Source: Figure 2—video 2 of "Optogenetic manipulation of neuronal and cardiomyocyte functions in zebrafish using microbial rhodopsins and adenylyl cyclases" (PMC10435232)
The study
The authors express light-sensitive proteins from microbes in chosen zebrafish cells, shine light on those cells in living larvae, and record behaviour or heartbeat. Here the cells are hindbrain reticulospinal V2a neurons, known from earlier work to take part in locomotion.

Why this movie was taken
It is one of a set testing different channelrhodopsins in these neurons. The larva is 3 days old, Tg(vsx2:GAL4FF);Tg(UAS-hsp70l:GtCCR4-3.0-EYFP, myl7:mCherry). GtCCR4 is a light-gated cation channel from an alga, fused to EYFP; the fluorescence is not what this movie records. The larva was embedded in agarose with the agarose around the tail cut away, and filmed in infrared (grey) from below the stage. The hindbrain received 520 nm light for 100 ms (0.4 mW/mm2, area 0.30 × 0.34 mm). A green circle added to the movie marks the light. Single panel; the printed clock runs from about −2.0 to +4.7 s, with zero presumably at light onset. No scale bar.

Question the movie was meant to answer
What does the tail do before, during and after the light pulse, and if anything changes, when and for how long?

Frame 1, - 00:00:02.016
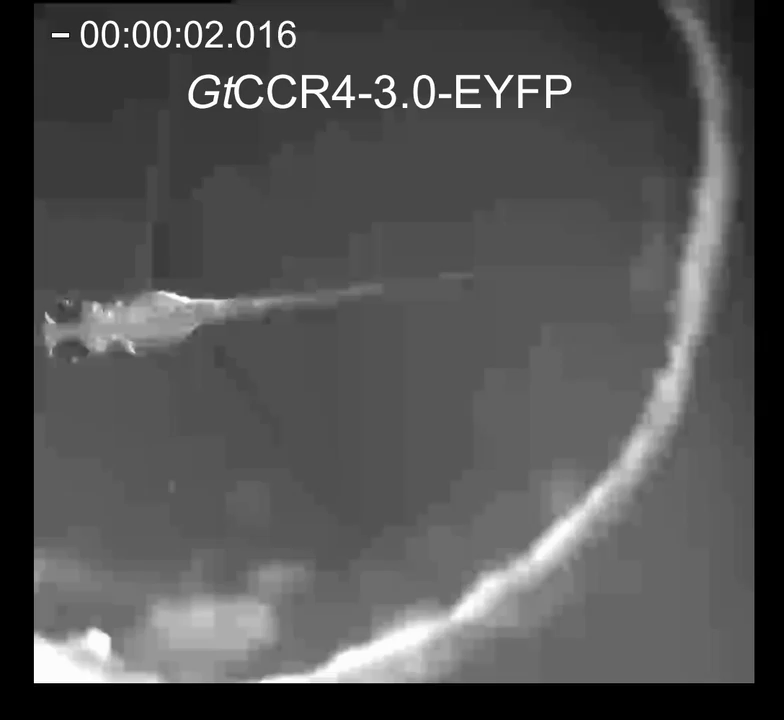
The larva's hindbrain-to-spinal cord locomotor pathway is at rest or close to it: about 2 s before the light, the tail extends straight back from the trunk with no bend, and no light marker is shown. One frame gives posture only, so stillness has to be judged from the frames that follow. The thin, transparent tail end is barely resolved, so small tip movements could be missed.

Hindbrain V2a neurons are known from other work to be excitatory and glutamatergic, and they include reticulospinal cells that can start swimming (PMC6449084). In the spinal cord they drive motor neurons and the premotor circuits whose left-right alternation, through crossed inhibition, bends the tail from side to side. At 2 to 3 days larvae swim in long but infrequent episodes of a second or more; the shorter, more frequent bouts of a few hundred milliseconds come about a day later (PMC7029186, PMC8492062). A straight tail is therefore the ordinary state at this age.

Agarose holds the head and trunk, while the freed tail reports the motor output. In the vsx2-expressing cells, GtCCR4 should open under 520 nm light, let cations in and depolarise the membrane. The experiment asks whether 100 ms of this drive is enough to start swimming, how quickly, and whether the movement outlasts the light. Spontaneous swimming is the main alternative, which makes this pre-light period the baseline.

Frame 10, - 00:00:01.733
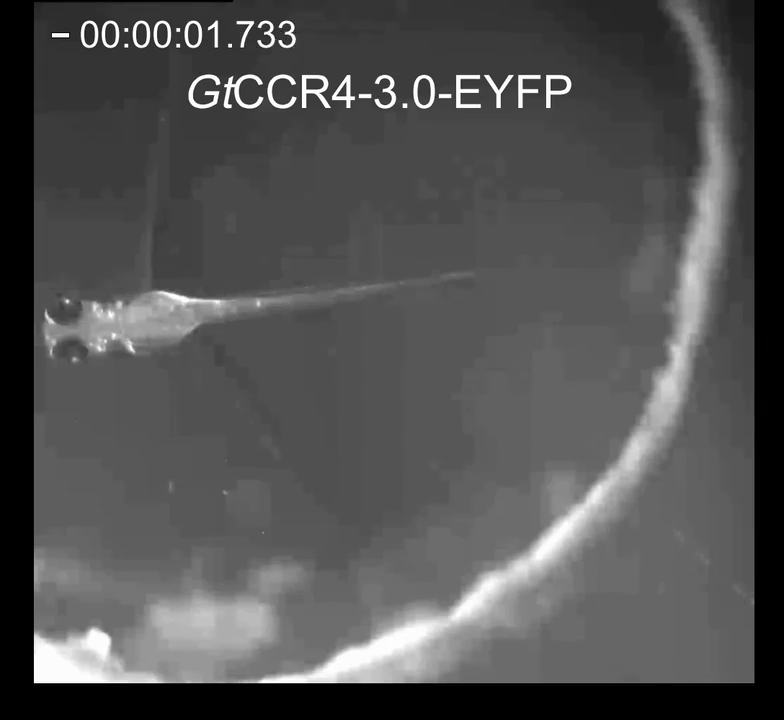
The locomotor circuit stays silent: over this roughly 0.28 s the tail holds the same straight line behind the trunk, with no bend at its base or along its length, and the light is still off. Almost the whole tail can now be followed, because the image has sharpened rather than because the larva moved, so the earlier worry about missed movements eases for all but the thin end.

In other work, swimming at 3 days comes in episodes of about a second or more with tail beats at 20 to 40 Hz (PMC7029186). An episode in progress should therefore have put the tail in different positions across this interval, though a very brief, small twitch could escape. The V2a drive to the spinal cord is probably below the level needed to recruit motor neurons rhythmically. Neither the infrared light nor GtCCR4 expression itself is evoking swimming here, but 0.28 s is too short to judge how often this larva swims spontaneously.

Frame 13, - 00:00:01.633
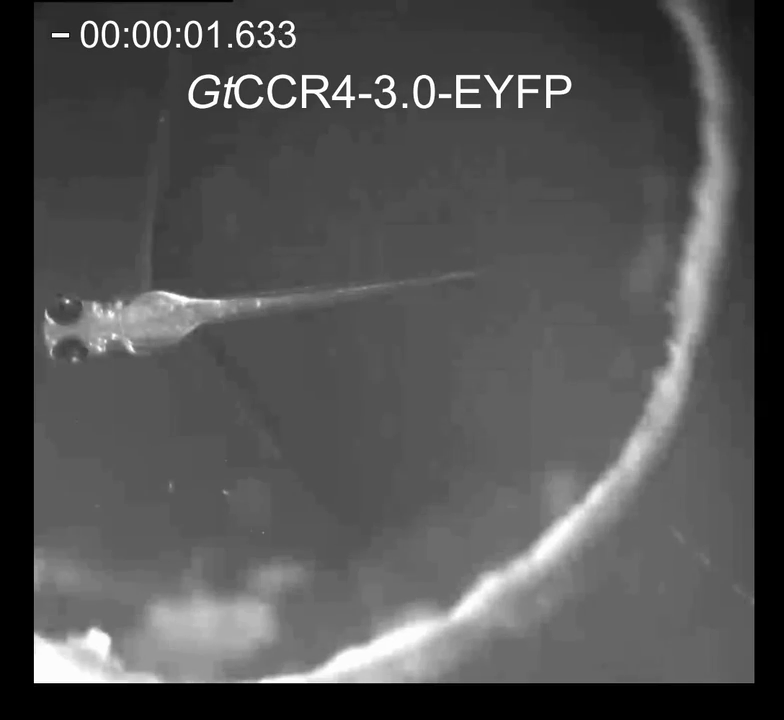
The spinal motor circuit produces no visible output over this further 0.1 s: the tail keeps the same straight line from its base back, as far as its thin end can be followed, in every recorded frame, about 33 ms apart, and the light is still off. That spacing matters, because a tail beat at tens of hertz can complete a cycle between two frames. Repeated sampling of a beating tail would still be unlikely to catch it in the same straight posture each time, so rest is the better reading, and only a single faint twitch between frames could hide.

The held posture probably reflects little or no phasic drive from the motor neurons to the trunk muscle. It cannot show whether the V2a neurons are completely silent, since sparse firing below the threshold for recruiting motor neurons would look the same. The quiet baseline now spans nearly 0.4 s.

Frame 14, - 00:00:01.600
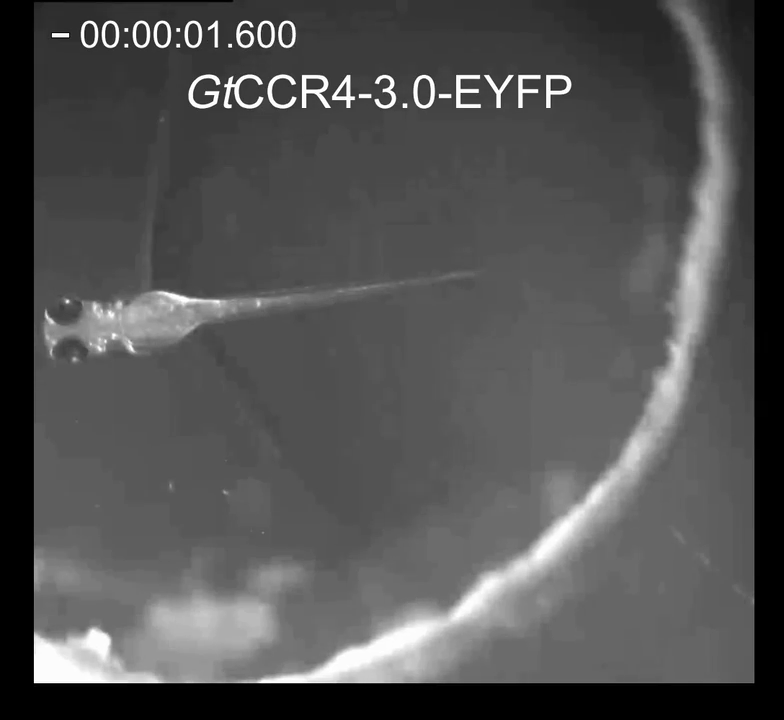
The larva's locomotor circuit remains at rest: one recorded frame later, about 33 ms on, the tail lies along the same straight line from the trunk toward its tip, and the light is still off. Neither side of the trunk shows the bend that a one-sided burst of motor neuron firing would produce, so the spinal cord is probably still receiving too little descending drive to start a bout.

The added interval is short and extends the quiet baseline only to a little over 0.4 s. It strengthens the case for rest without saying anything new about the V2a neurons themselves, whose membrane voltage is not recorded here. With about 1.6 s left before the expected light, a spontaneous bout could still occur.

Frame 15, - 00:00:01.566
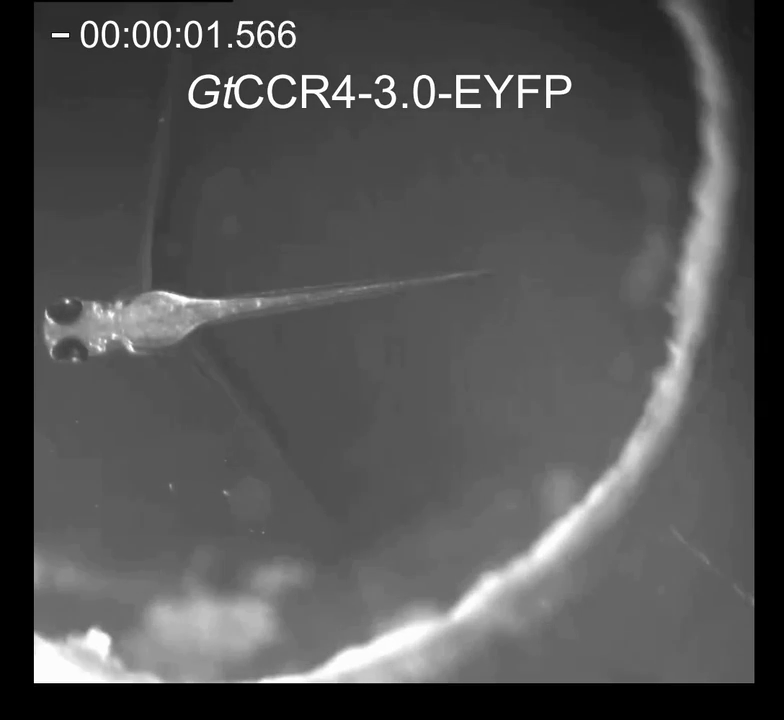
The larva's swimming circuit stays at rest: about 33 ms on, the tail keeps the same straight line from the trunk back, and the light is still off. The faint tail end can be followed slightly further than one frame ago, but it lies on the same line and the image has sharpened as a whole, so this is not a tail movement.

The quiet baseline now spans 0.45 s. Descending and spinal excitation probably remains too weak to drive the trunk muscle into a bend, but one more still frame adds nothing about V2a firing itself.

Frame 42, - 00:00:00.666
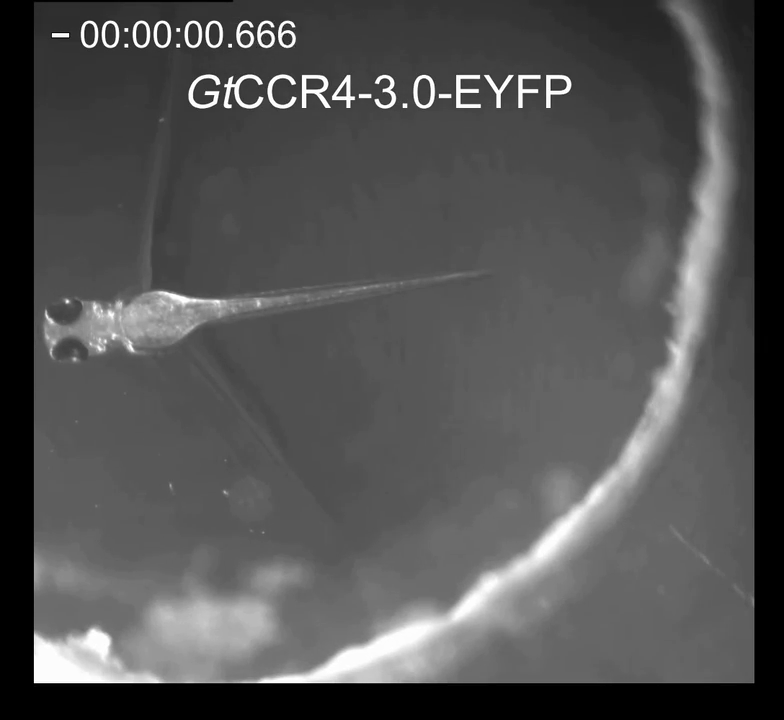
The larva's locomotor circuit stays at rest for another 0.9 s: the tail keeps the same straight line behind the trunk in every recorded frame, to within about 0.2% of body length, and the light is still off. Swimming of any length beyond one 33 ms frame interval would have shown as a displaced or smeared tail.

The quiet baseline now spans 1.35 s, which makes it more useful as a reference for movement that follows the light soon after onset. It fits a spinal network that is not being driven into rhythm, probably with V2a neurons silent or firing too sparsely to recruit it. One trial still cannot give a spontaneous bout rate, since swimming at this age is infrequent (PMC7029186), and stillness does not yet show that the circuit is able to respond.

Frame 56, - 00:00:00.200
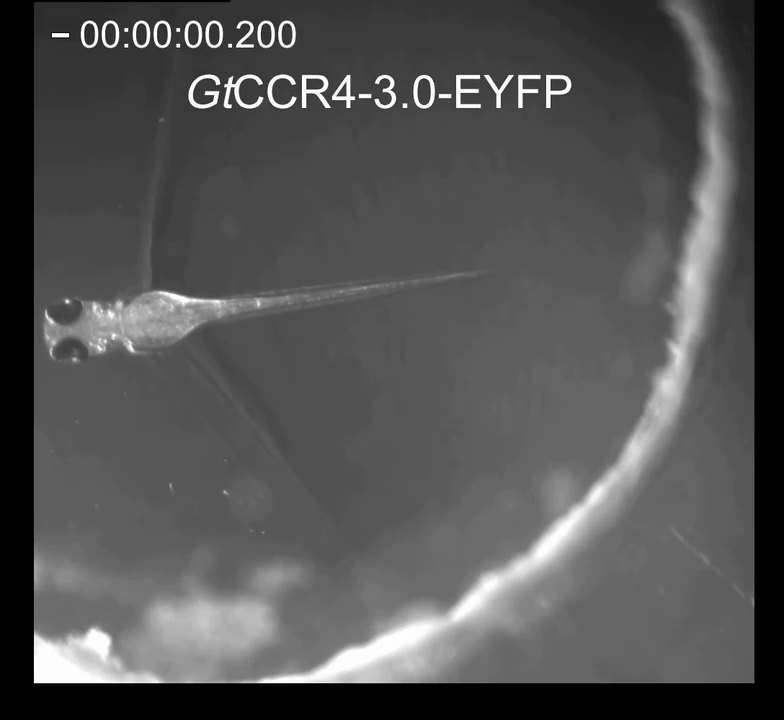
The larva's locomotor circuit is still at rest 0.2 s before the expected light. Over this 0.47 s the tail holds the same straight line from trunk to tip at every moment checked, at most 0.1 s apart, and the hindbrain is still unlit. No bend is building at the tail base either, so the trunk muscles on the two sides are probably both receiving little or no phasic motor neuron drive.

The quiet baseline now spans about 1.8 s, and no bout is under way as the pulse approaches. Tail movement beginning just after onset would therefore be a new bout rather than the continuation of an old one, although a spontaneous start that happened to coincide with the light could not be excluded from one trial. The V2a neurons are probably near their resting potential, with GtCCR4 largely closed, but neither is measured here.

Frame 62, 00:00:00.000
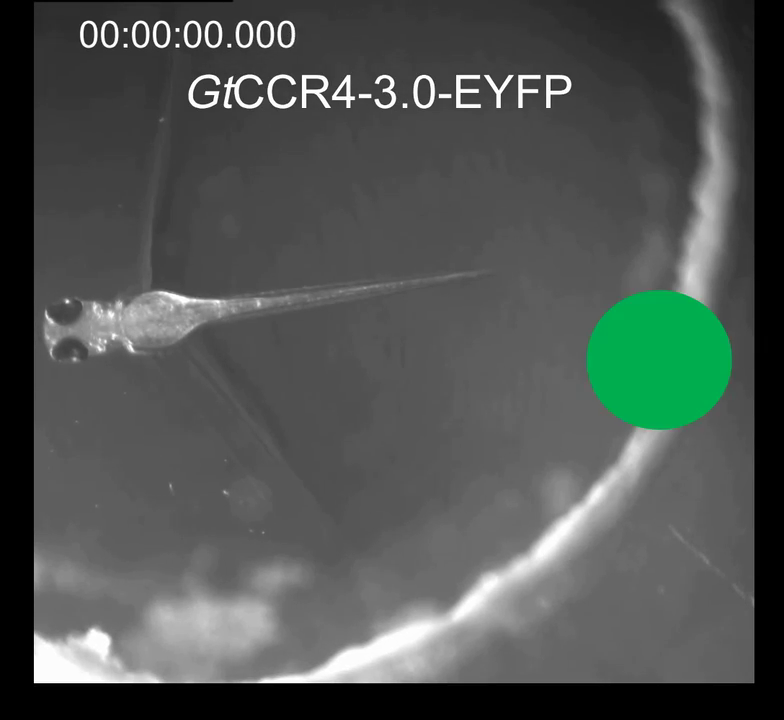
The light pulse has just begun, and the larva's locomotor circuit has not yet produced any movement. The light marker first appears at clock zero, which confirms zero as light onset to within one frame, while the tail keeps the same straight line in that frame and in every frame of the preceding 0.2 s. The marker is drawn away from the larva, so it shows when the light is on, not where.

GtCCR4 is probably starting to open and depolarise the V2a neurons. Channelrhodopsins typically open within milliseconds, but the neurons must still reach spike threshold, and their spikes must recruit spinal circuits and muscle before the tail bends. A straight tail at onset therefore does not mean the stimulus has failed. The quiet baseline is now complete at about 2.0 s, and any response latency can be resolved only to about 33 ms.

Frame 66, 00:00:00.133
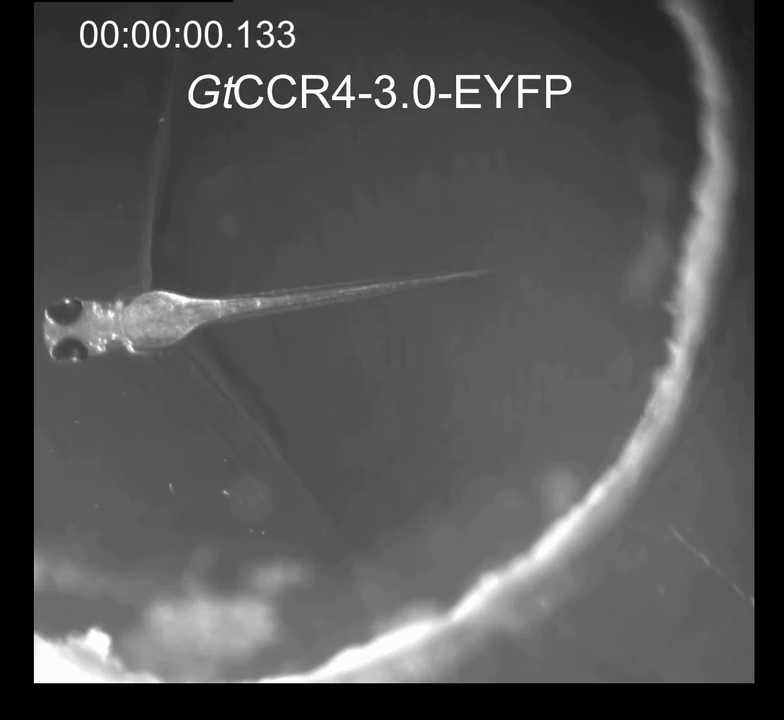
The larva's locomotor circuit has passed through the whole light pulse without producing a visible tail movement. The light marker stays on in every frame from zero to 0.100 s and is gone by 0.133 s, as expected for a 100 ms pulse, and the tail keeps its pre-light line from trunk to tip in all of them. Any response therefore has a latency longer than about 0.13 s, barring a small twitch between frames.

This is longer than channel opening and axonal conduction should need, so the delay, if it is one, probably lies in bringing the V2a neurons to threshold or in the spinal network building enough excitation to start a rhythm. The depolarisation may instead be too weak or reach too few cells, and the movie cannot separate these. GtCCR4 should now be closing, but spikes already fired could still start a late bout through recurrent excitation, so failure cannot be called yet.

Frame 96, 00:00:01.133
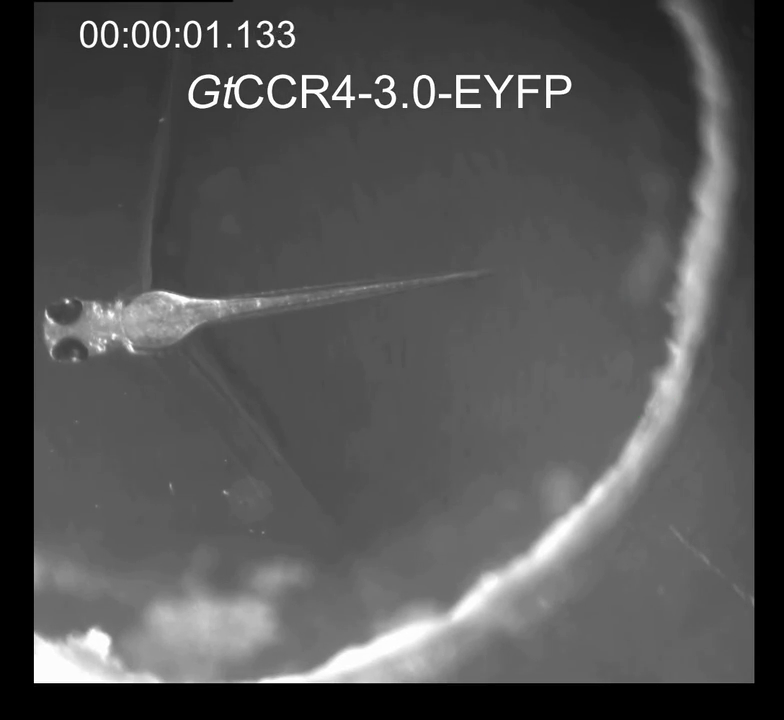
The larva's locomotor circuit stays at rest for the full second after the pulse: the tail keeps its pre-light line from trunk to tip in every recorded frame, to within about 0.1% of body length. No bout has started, and only a flick shorter than the 33 ms frame interval could have been missed.

The channels themselves have almost certainly closed: in cultured cells GtCCR4 current decays with a time constant of about 37 ms after the light goes off (PMC10172181). Insensitivity to light is not an obvious reason for silence either, since among the algal channels compared there GtCCR4 gave the largest current at a similar weak light, 0.3 mW/mm2. Low or patchy expression, too few cells lit, or V2a firing that has not recruited the spinal rhythm would all look like this.

A late start is still possible. In another larva of this study, with GtCCR4 under a different tag, the tail first swam clearly about 0.80 s after light onset, and tadpole reticulospinal neurons can hold a slow build-up of excitation for nearly a second after a brief touch (PMC6292811). The longer the rest lasts, the harder it becomes to tell such a start from spontaneous swimming.

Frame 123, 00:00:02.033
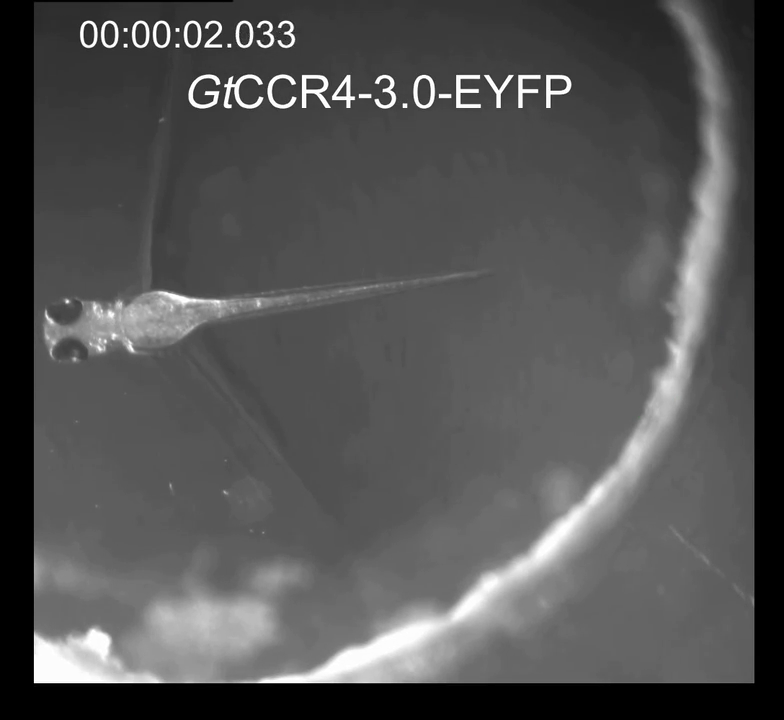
The larva's locomotor circuit stays at rest for another 0.9 s: the tail holds its pre-light line from trunk to tip in every recorded frame, and neither the tail base nor the trunk shows a bend.

The quiet period after light onset, about 2.0 s, now matches the baseline before it, so the pulse has so far produced no detectable change in tail behaviour. There is no rebound bout in the time when the V2a neurons should have been recovering from any depolarisation. The larva has not moved at all yet, so the movie has no positive control: too little GtCCR4 current in the V2a neurons, V2a firing without recruitment of the spinal rhythm, and a poorly excitable spinal network in this mounted larva remain open. A slow rise of excitation that has not yet reached threshold cannot be excluded.

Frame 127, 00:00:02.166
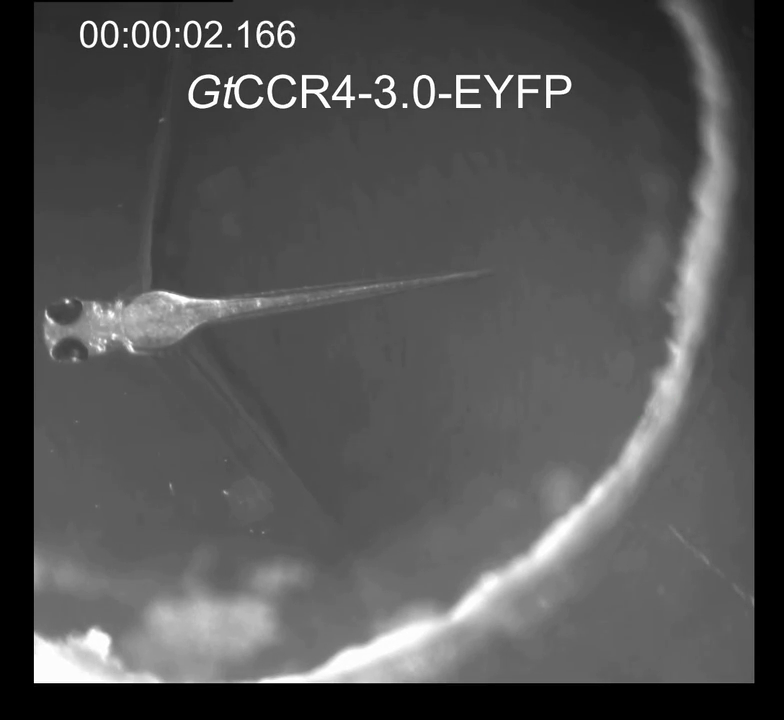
The larva's locomotor circuit stays at rest for a further 0.13 s: the tail keeps the same straight line from trunk to tip in every recorded frame, about 33 ms apart, and neither side of the trunk bends. With sampling this close, a swim bout would very probably have shown, and only a faint twitch between frames could hide.

The quiet period after light onset now reaches about 2.17 s, slightly longer than the baseline before it. By now GtCCR4 has probably been closed for around 2 s, so the channel itself is no longer driving the V2a neurons; only activity the pulse left behind in the network could still do so. The added stillness cannot tell V2a neurons that never reached threshold from V2a neurons that fired without recruiting the spinal rhythm.

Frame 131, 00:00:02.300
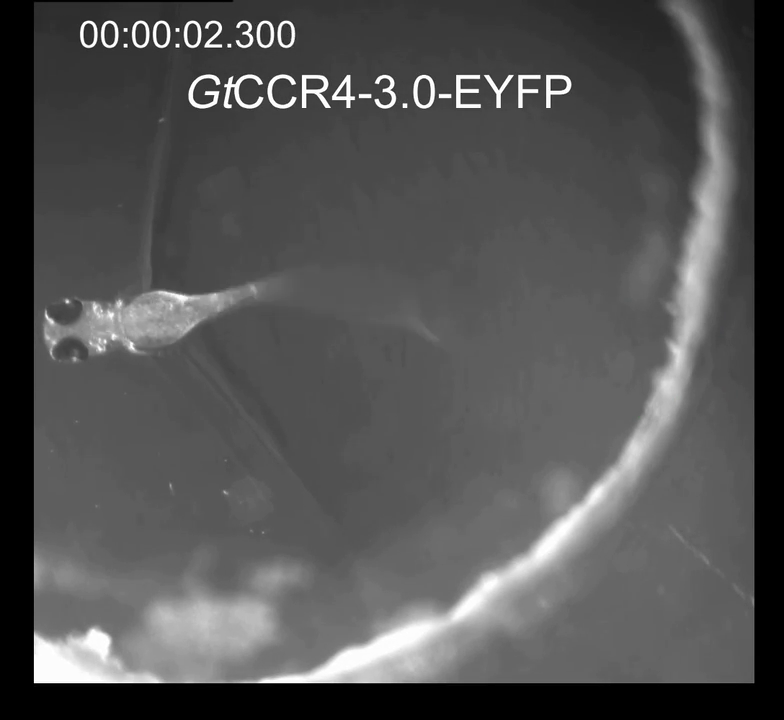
The larva's locomotor circuit has abruptly switched from rest to movement. The tail keeps its resting line through 2.266 s, and by 2.300 s its end is thrown to one side while its base swings about 13 degrees the other way. Opposite bends at base and tip suggest muscle activity alternating along the body, as in swimming, but one frame cannot show a rhythm. The mid-tail is smeared within one exposure, so the movement is fast and its exact path is lost.

The onset comes about 2.2 s after the light ended, far too late for direct GtCCR4 current, since the channel closes within a fraction of a second (PMC10172181). The cause is open. A spontaneous bout could fall here by chance, but in the same kind of preparation unmodified siblings moved in only about 9 to 15% of 8 s windows after 470 or 520 nm light (PMC10435233). A slow, light-triggered rise of excitation is also plausible: another GtCCR4 larva of this study began swimming clearly 0.80 s after light onset, although 2.3 s is much longer. An unseen disturbance cannot be excluded. This movement shows that the spinal circuit and trunk muscle can bend the freed tail, which weakens the idea of a poorly excitable larva without deciding between the triggers.

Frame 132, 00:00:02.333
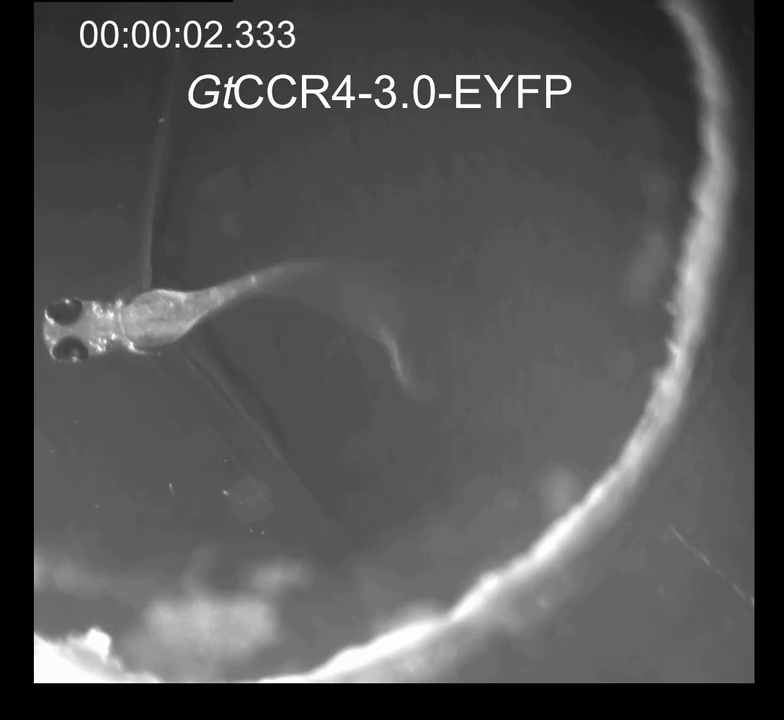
The larva's spinal motor circuit is still driving the tail, and the bend has deepened. One frame later the tail end is clearly farther to the same side, about a quarter of a body length off the resting line, and curls almost crosswise to the trunk, while the base tilts further the opposite way, about 19 degrees from rest.

Muscle on the side toward the tip is probably shortening strongly in the mid-to-rear tail, while the opposite tilt at the base reflects opposite-side activity there or mechanical recoil against the held trunk. The mid-tail is again smeared by fast motion within one exposure, but the tail end is sharper, perhaps because it slows near the peak of its swing.

Movement in two successive frames rules out an isolated single-frame flick. It does not yet show alternation: one growing bend, or similar phases of two rapid beats, would look alike. The large amplitude says nothing about what triggered the movement.

